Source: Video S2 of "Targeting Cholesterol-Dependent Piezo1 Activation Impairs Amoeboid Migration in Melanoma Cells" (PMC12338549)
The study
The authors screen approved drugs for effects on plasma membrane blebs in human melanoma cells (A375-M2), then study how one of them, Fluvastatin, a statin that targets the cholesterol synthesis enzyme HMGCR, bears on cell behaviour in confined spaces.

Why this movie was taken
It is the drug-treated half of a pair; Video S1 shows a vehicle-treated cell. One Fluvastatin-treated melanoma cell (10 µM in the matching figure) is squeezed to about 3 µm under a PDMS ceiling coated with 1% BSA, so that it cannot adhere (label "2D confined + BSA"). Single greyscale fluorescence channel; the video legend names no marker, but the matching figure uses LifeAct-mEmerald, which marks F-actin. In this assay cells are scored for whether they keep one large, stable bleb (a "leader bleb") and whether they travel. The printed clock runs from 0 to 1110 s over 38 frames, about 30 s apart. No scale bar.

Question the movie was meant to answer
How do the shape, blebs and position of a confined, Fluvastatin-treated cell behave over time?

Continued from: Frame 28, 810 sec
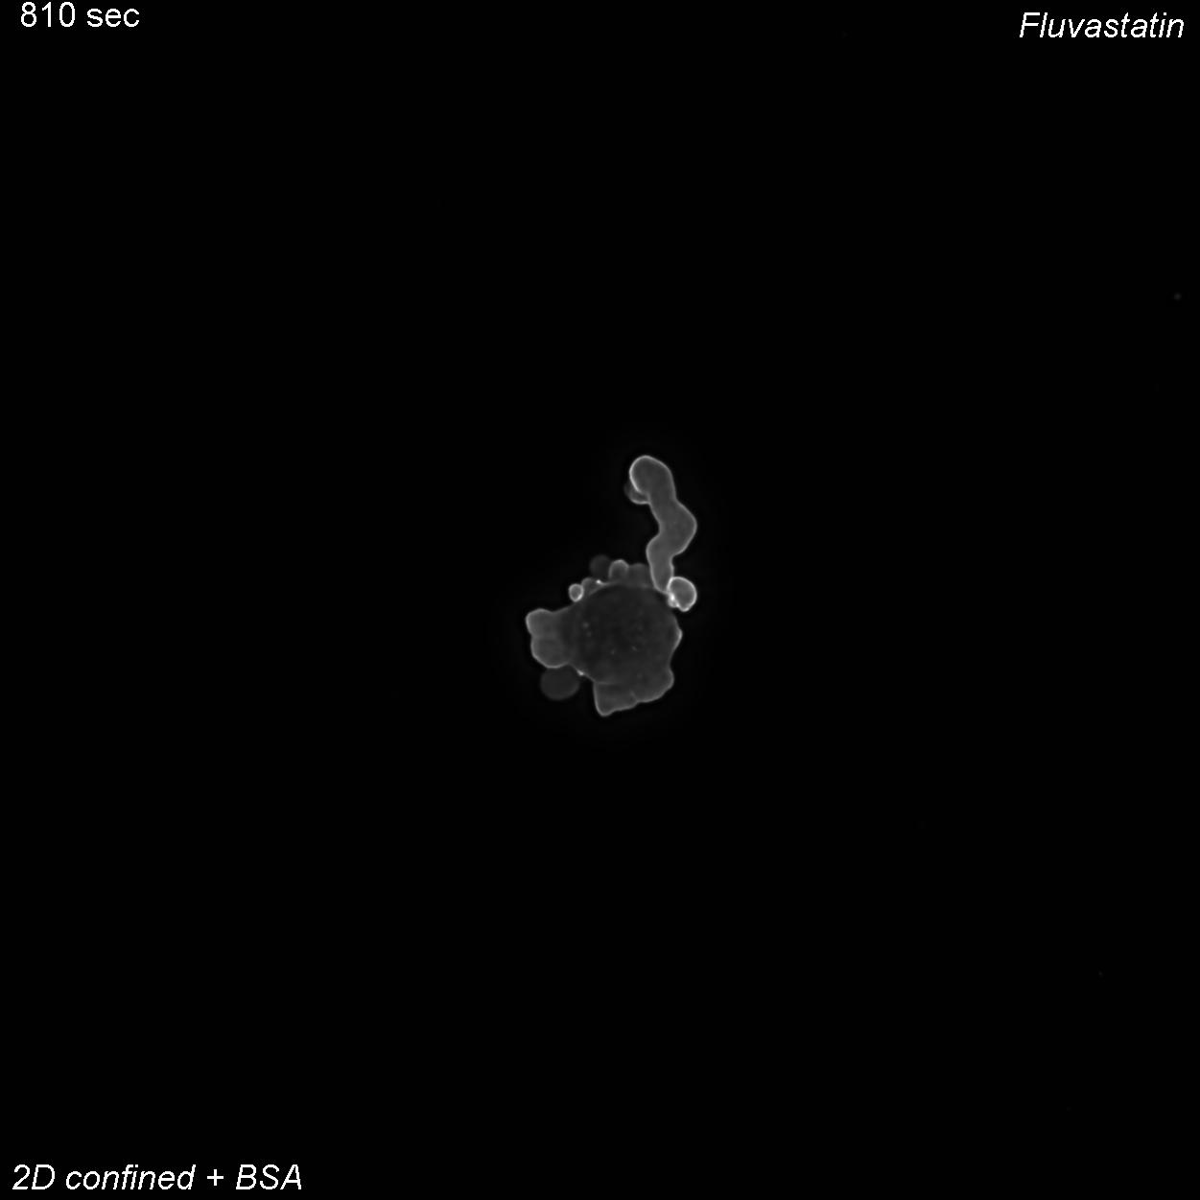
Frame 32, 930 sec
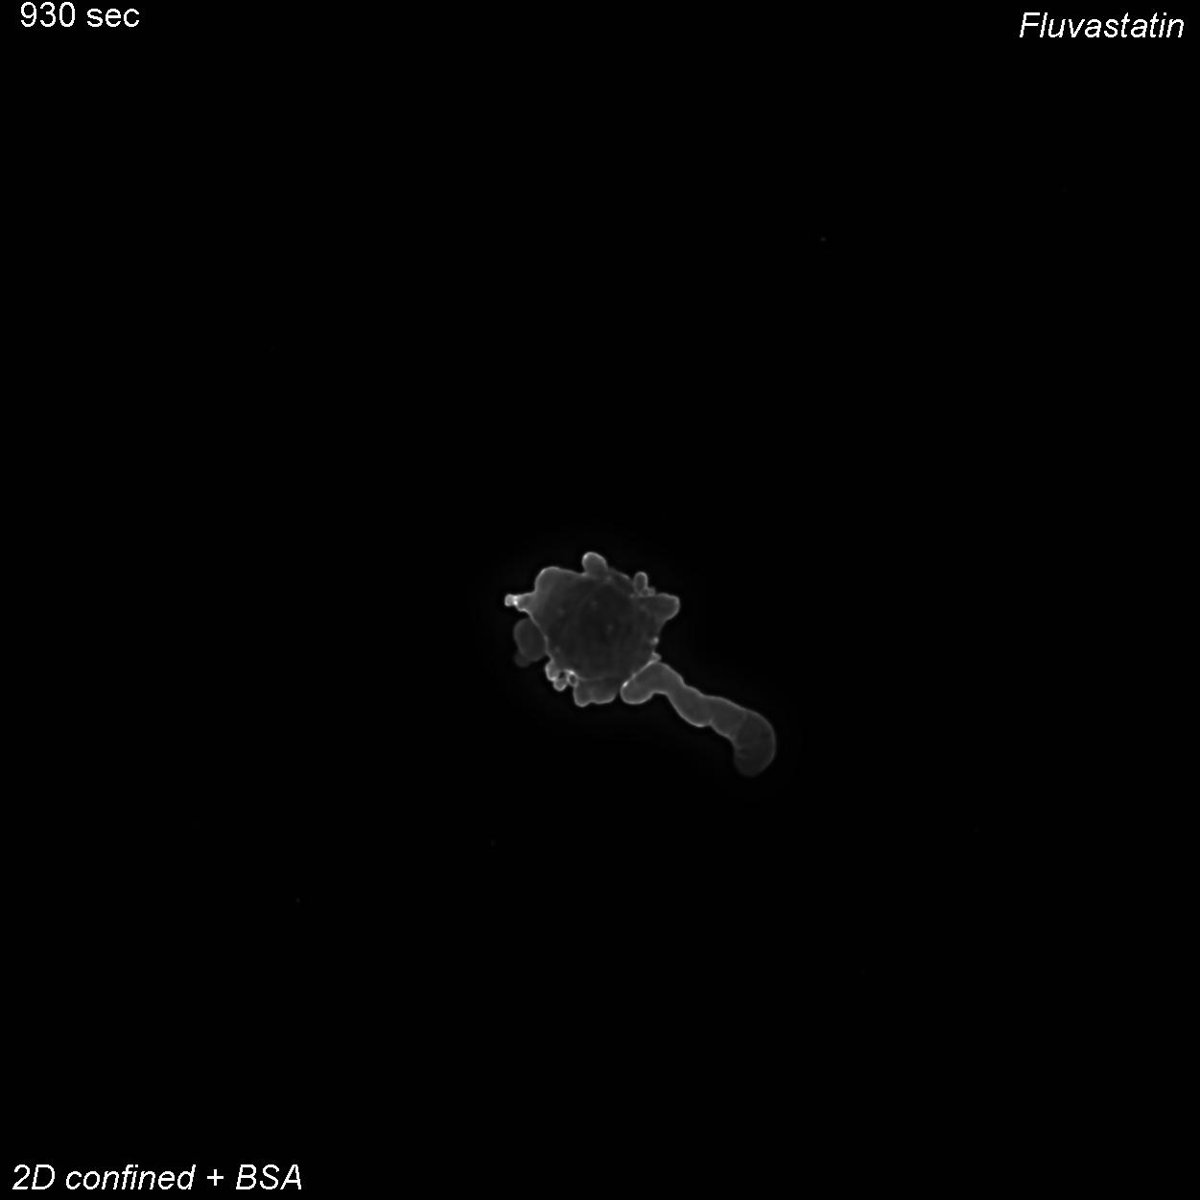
The cell splits its outflow between opposite sides, then abandons both for a third outlet. By 840 s the wavy bleb has contracted into a bright pear with an even actin rim, while a tapered bleb leaves the opposite flank, probably fed by the lobes there at 810 s. By 870 s that bleb is a bright stub and the pear has given way to two thin arms. One arm is well rimmed; the other is dimmer, with stacked arcs suggesting recent, stepwise detachment. By 900 s each side carries one finger.

By 930 s both fingers are gone, leaving small buds and bright knots, and one long bleb points elsewhere, its dim end beyond an actin arc probably still advancing. Simultaneous opposite outlets show that rotation of one persistent neck cannot explain all the redirection, as I suggested at 660 s. The body has shifted only slightly, and not toward the new bleb, so competition still prevents sustained polarity.

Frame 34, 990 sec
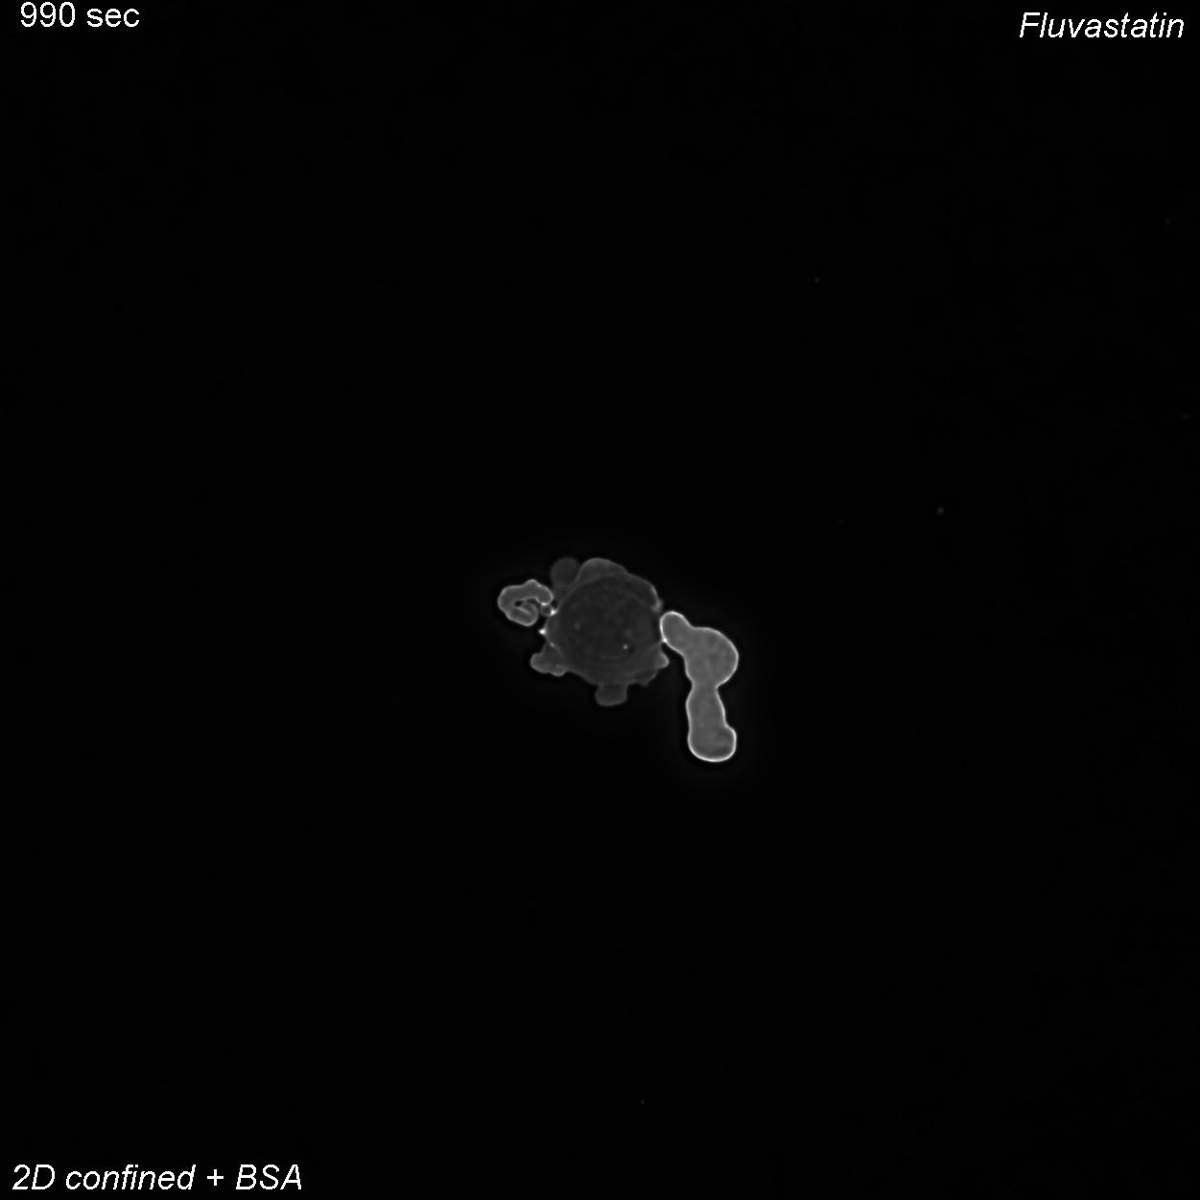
The cell keeps one large bleb for at least 60 s but keeps changing its shape. By 960 s the bleb's base has thickened and its far part hooks back toward the level of the body, with stacked arcs at the narrow, dim end suggesting stepwise detachment. The advance I expected at 930 s therefore did not last in its original direction. By 990 s the bleb has bent the other way into a waisted form. It is brighter behind a continuous rim strongest at the far end, as expected if ageing cortex contracts on retained cytoplasm.

The neck is now farther around the body, and the actin knots opposite shift the same way, so modest rotation is plausible, though an internal bright spot does not follow. A small, curled, well-rimmed bleb has grown beside those knots, so a collapsed site probably reopened. Beneath the body's dim flank blebs lies an arc, probably cortex left by detachment. The body remains nearly in place, so a persisting bleb alone does not produce travel.

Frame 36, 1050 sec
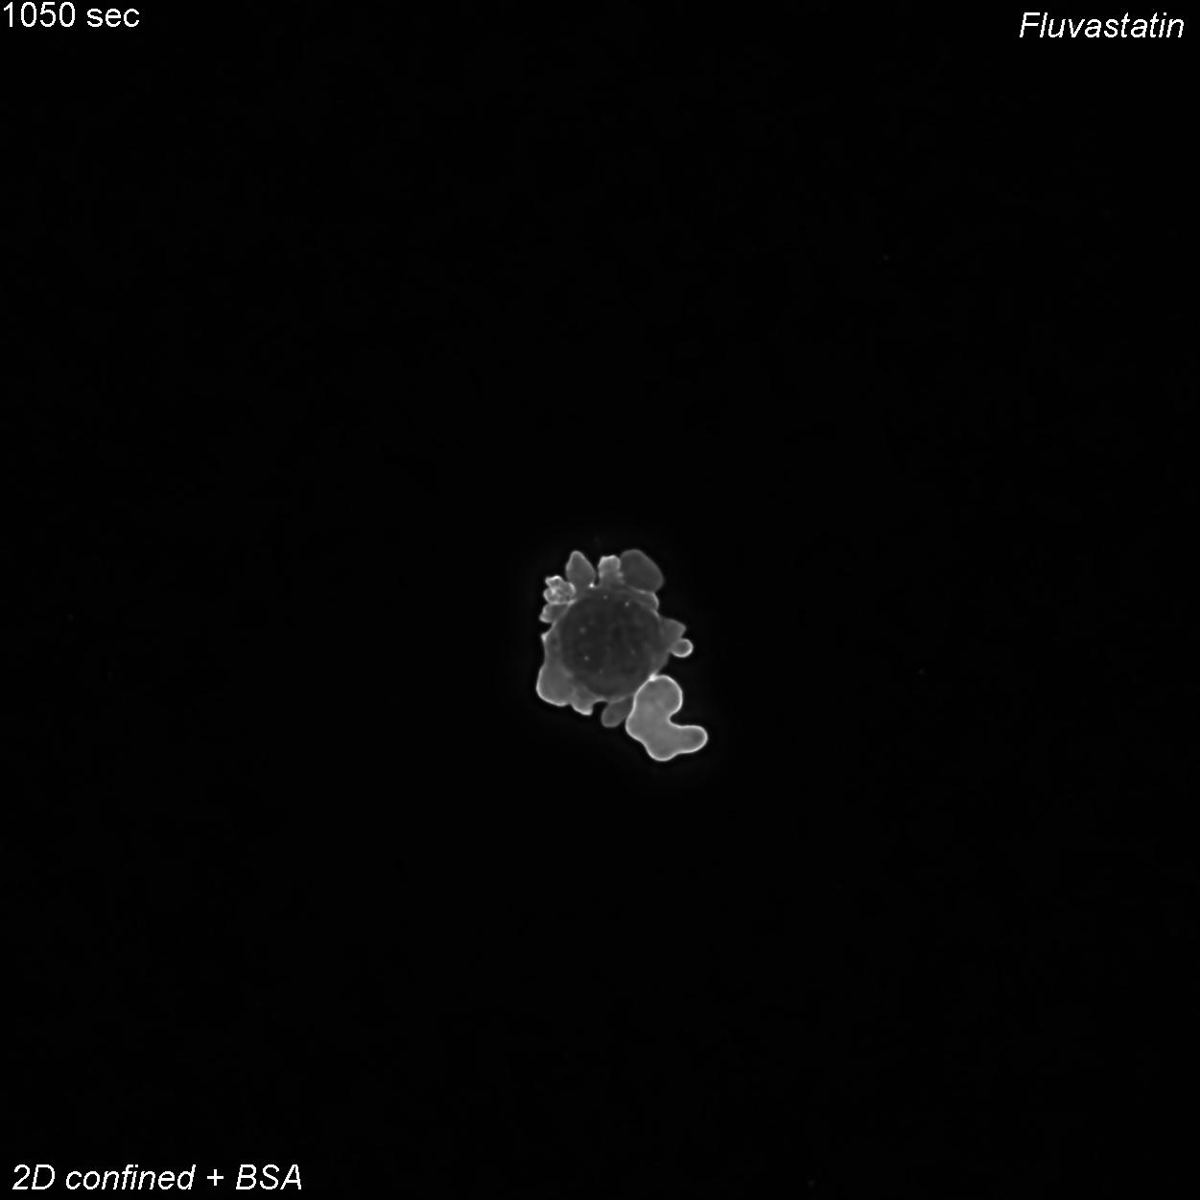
The cell keeps its dominant bleb but repeatedly contracts and reshapes it, without driving it steadily outward. By 1020 s the waisted bleb has collapsed into a smooth, bright oval behind an even actin rim, as expected when a mature cortex under fairly uniform tension squeezes cytoplasm together. By 1050 s it has bent, with a blunt finger pointing sideways from its far end. That finger is already rimmed and lacks a dim cap, so it may come from uneven cortical contraction, or from a detachment that healed between samples.

The neck moves around the body by 1020 s and then stays nearly put while the bleb bends, so rotation does not explain this latest change. Meanwhile, the body's curled bleb disappears, and many small lobes surround a rounder core by 1020 s; one crumpled, actin-rich cluster at 1050 s is probably resorbing. Several weak outlets therefore still compete. The bleb has probably lasted about 120 s, yet the body has shifted only slightly.

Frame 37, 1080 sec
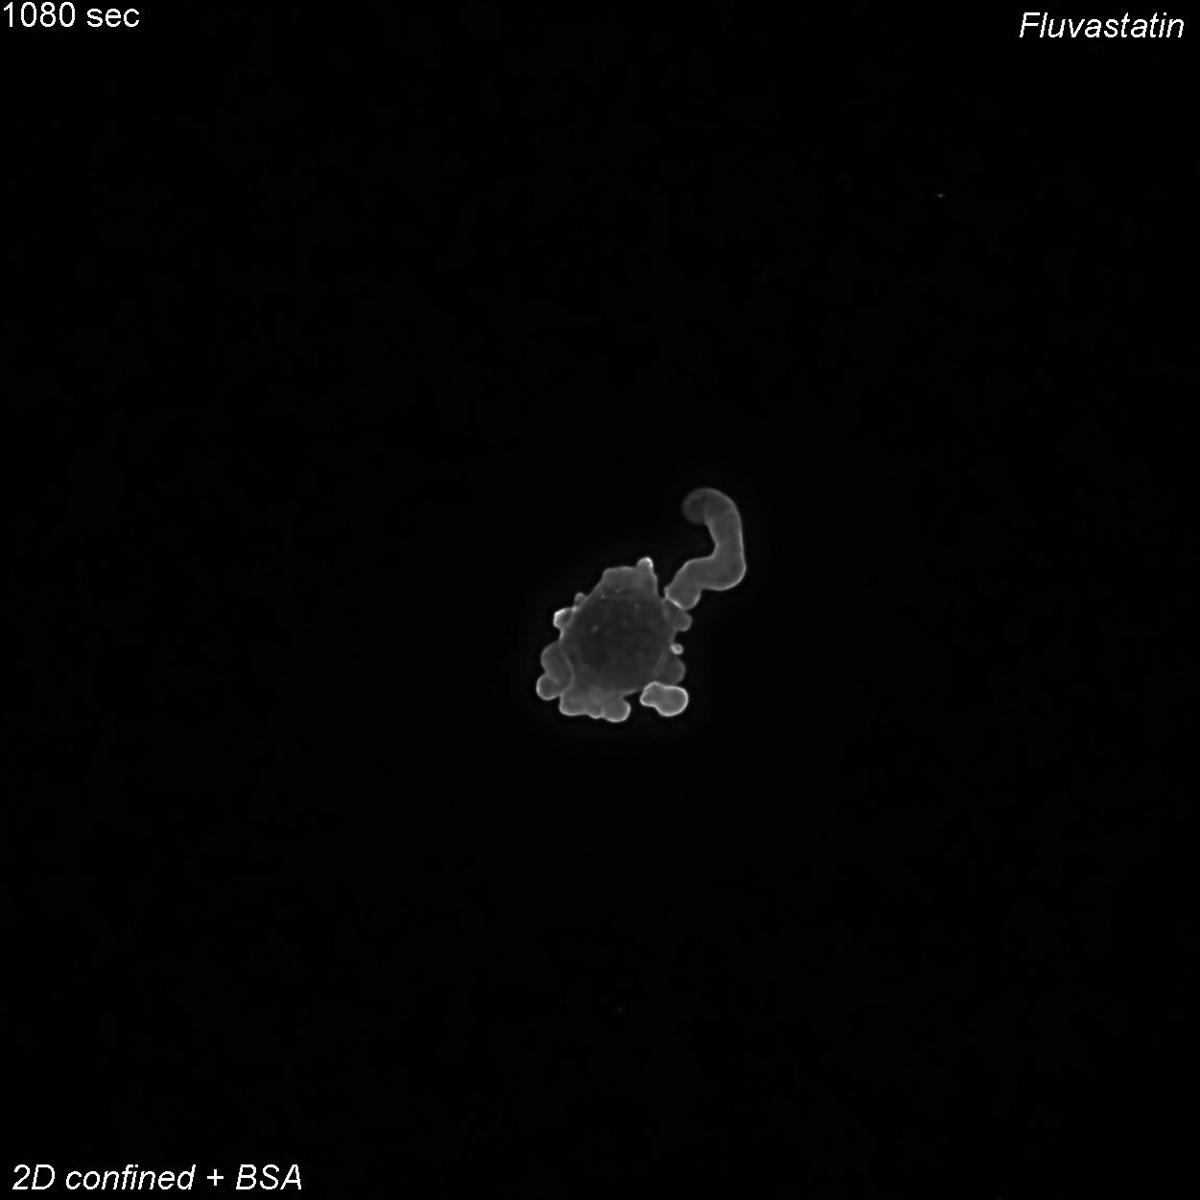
The cell drains its dominant bleb within 30 s and sends a long, hooked bleb from another flank, so about 120 s of persistence did not commit it to that outlet. A small, intensely rimmed remnant marks the old site, as expected if mature cortex contracted and squeezed cytoplasm back through the body. No open neck to the remnant is visible, so pinching off is possible. Shrinking blebs elsewhere on the body may also have supplied the new one.

The new bleb is dimmer than the one it replaces, and actin arcs behind its faint, curled tip suggest recent stepwise detachment. An actin line already crosses its narrow base, perhaps a cortex left by detachment or a forming constriction. The small flank bleb between the two outlets shrinks nearly in place, which argues against whole-body rotation. The crumpled cluster compacts to a knot, supporting resorption, while the body has barely moved.

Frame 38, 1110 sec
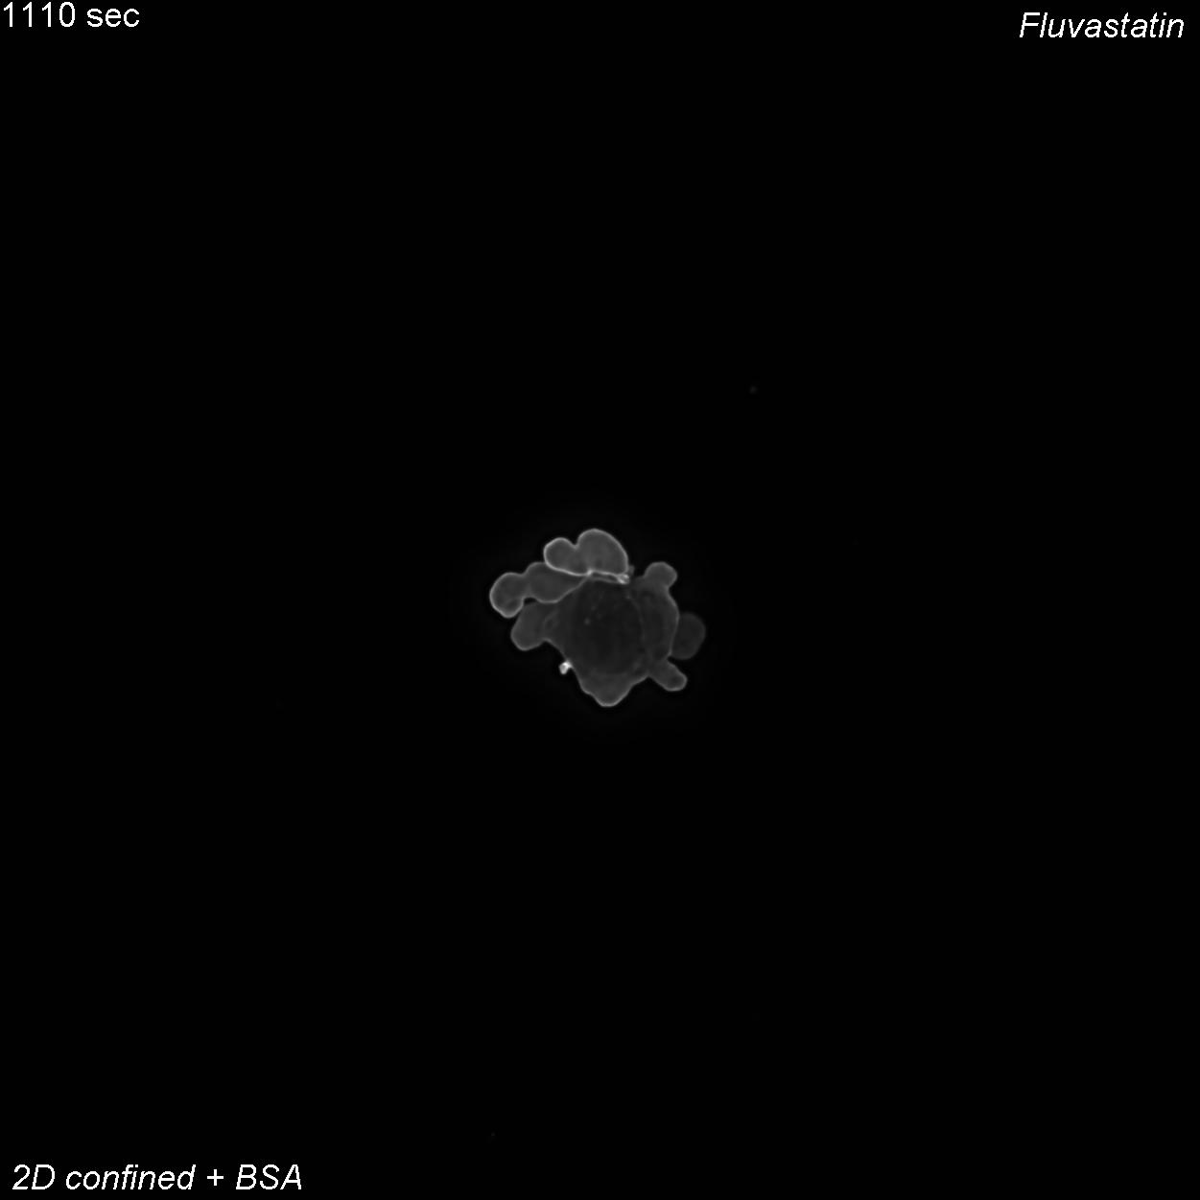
The cell ends the movie by giving up another long bleb within 30 s and spreading its outflow around most of the body's edge. The hooked bleb has probably contracted into the bright, two-lobed bleb pressed against the body, whose unbroken rim fits cortex that has caught up and shortened. Its base is farther around the body, and an actin knot on the opposite edge shifts in the same rotational sense, so the outer cortex may have turned; the internal spots move little, and the knot's identity is uncertain.

Cytoplasm has probably also returned to the body, where one flank swells beyond an actin arc likely left by detachment. A round, nearly rimless bleb beside it looks newly detached. The intense remnant is no longer recognisable, so it was probably resorbed.

Over 1110 s, contraction, detachment and cortex repair continue, but no bleb is stabilised and the body hardly travels. Whether Fluvastatin causes this, and through cholesterol or Rho-family GTPases, needs the vehicle-treated cell and other tests.

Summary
Actomyosin contraction in this confined cell probably pressurises the cytoplasm, and membrane bulges where it leaves its cortex. If the probe is LifeAct, dim, nearly rimless tips are fresh detachments, and brightening rims are rebuilt cortex that contracts and squeezes cytoplasm onward. The cell runs this cycle throughout but does not settle on one outlet. Its first lobe shrinks to a stub by 60 s. A second bleb, repeatedly reshaped, probably lasts from 90 to 240 s, and a curved bleb opens from a flank by 270 s. Outflow reverses briefly at 420 s and again at 600 s. Another bleb probably contracts slowly from 480 to 570 s, one lasts from about 630 to 780 s, and one from 930 to 1050 s. By 1110 s several blebs surround the body. The body probably also turns in place, one way between about 420 and 540 s and the other way around 600–660 s, carrying outlets with it. It wanders but travels little.

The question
The movie clearly describes this cell. Its shape changes in nearly every 30-s interval. It often has one large bleb for roughly 90–150 s, holding at most about half of the cell's footprint, but each changes shape and is lost. The body drifts a little over half its diameter by 570–600 s, then partly returns, ending about a quarter to a third of a diameter from its start. The vehicle-treated cell of Video S1 behaves differently: apart from a brief spell with several blebs around 180–240 s, it keeps a dominant bleb, which grows to most of its footprint, and its body follows that bleb for about seven body diameters in 690 s, then leaves the field. The video legends accordingly call the vehicle cell leader mobile and this one no leader. In earlier work from this group, a leader bleb had to stay stable for 40 min (PMC9053814), longer than this clip. One cell per condition cannot show that Fluvastatin causes the difference, or whether cholesterol or Rho-family GTPases are involved. Sampling at 30 s also leaves some bleb identities uncertain.

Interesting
1. Blebs may advance in steps. Actin arcs behind dim tips (90, 930 and 1080 s) suggest that membrane detaches, cortex re-forms, then membrane detaches again. The vehicle-treated leader bleb also has dim caps and arcs, so this is probably not special to the drug. I am fairly confident, although folds or overlapping blebs could make similar lines. Imaging membrane and actin together every 1–2 s would test this.

2. Blebs on different sides seem to compete for shared cytoplasm. One often shrinks as another grows (600 s), but opposite outlets can coexist (840–900 s). The whole cell's footprint varies by only about 3% throughout, as expected if the ceiling fixes height, so area is a fair guide to volume. I am moderately confident. Local laser ablation of the cortex could show whether a new outlet drains existing blebs.

3. Body rotation may explain part of the redirection. Inclusions inside the body and the neck move the same way from 420 to 540 s, as do actin knots, a flank bleb and an internal streak from 630 to 660 s, though by different amounts. I am fairly confident of turning, less of its cause; off-centre cortical flow could apply a torque. Tracking a nuclear label and cortical actin speckles would test this.

4. Collapsed blebs may leave dense actin knots (270, 600 and 1110 s). These could be compacted cortex that resists new detachment, although one site near a knot apparently reopened by 990 s. I am confident the knots recur, but not of their role. Imaging myosin II and ezrin would test their contractility and membrane attachment.

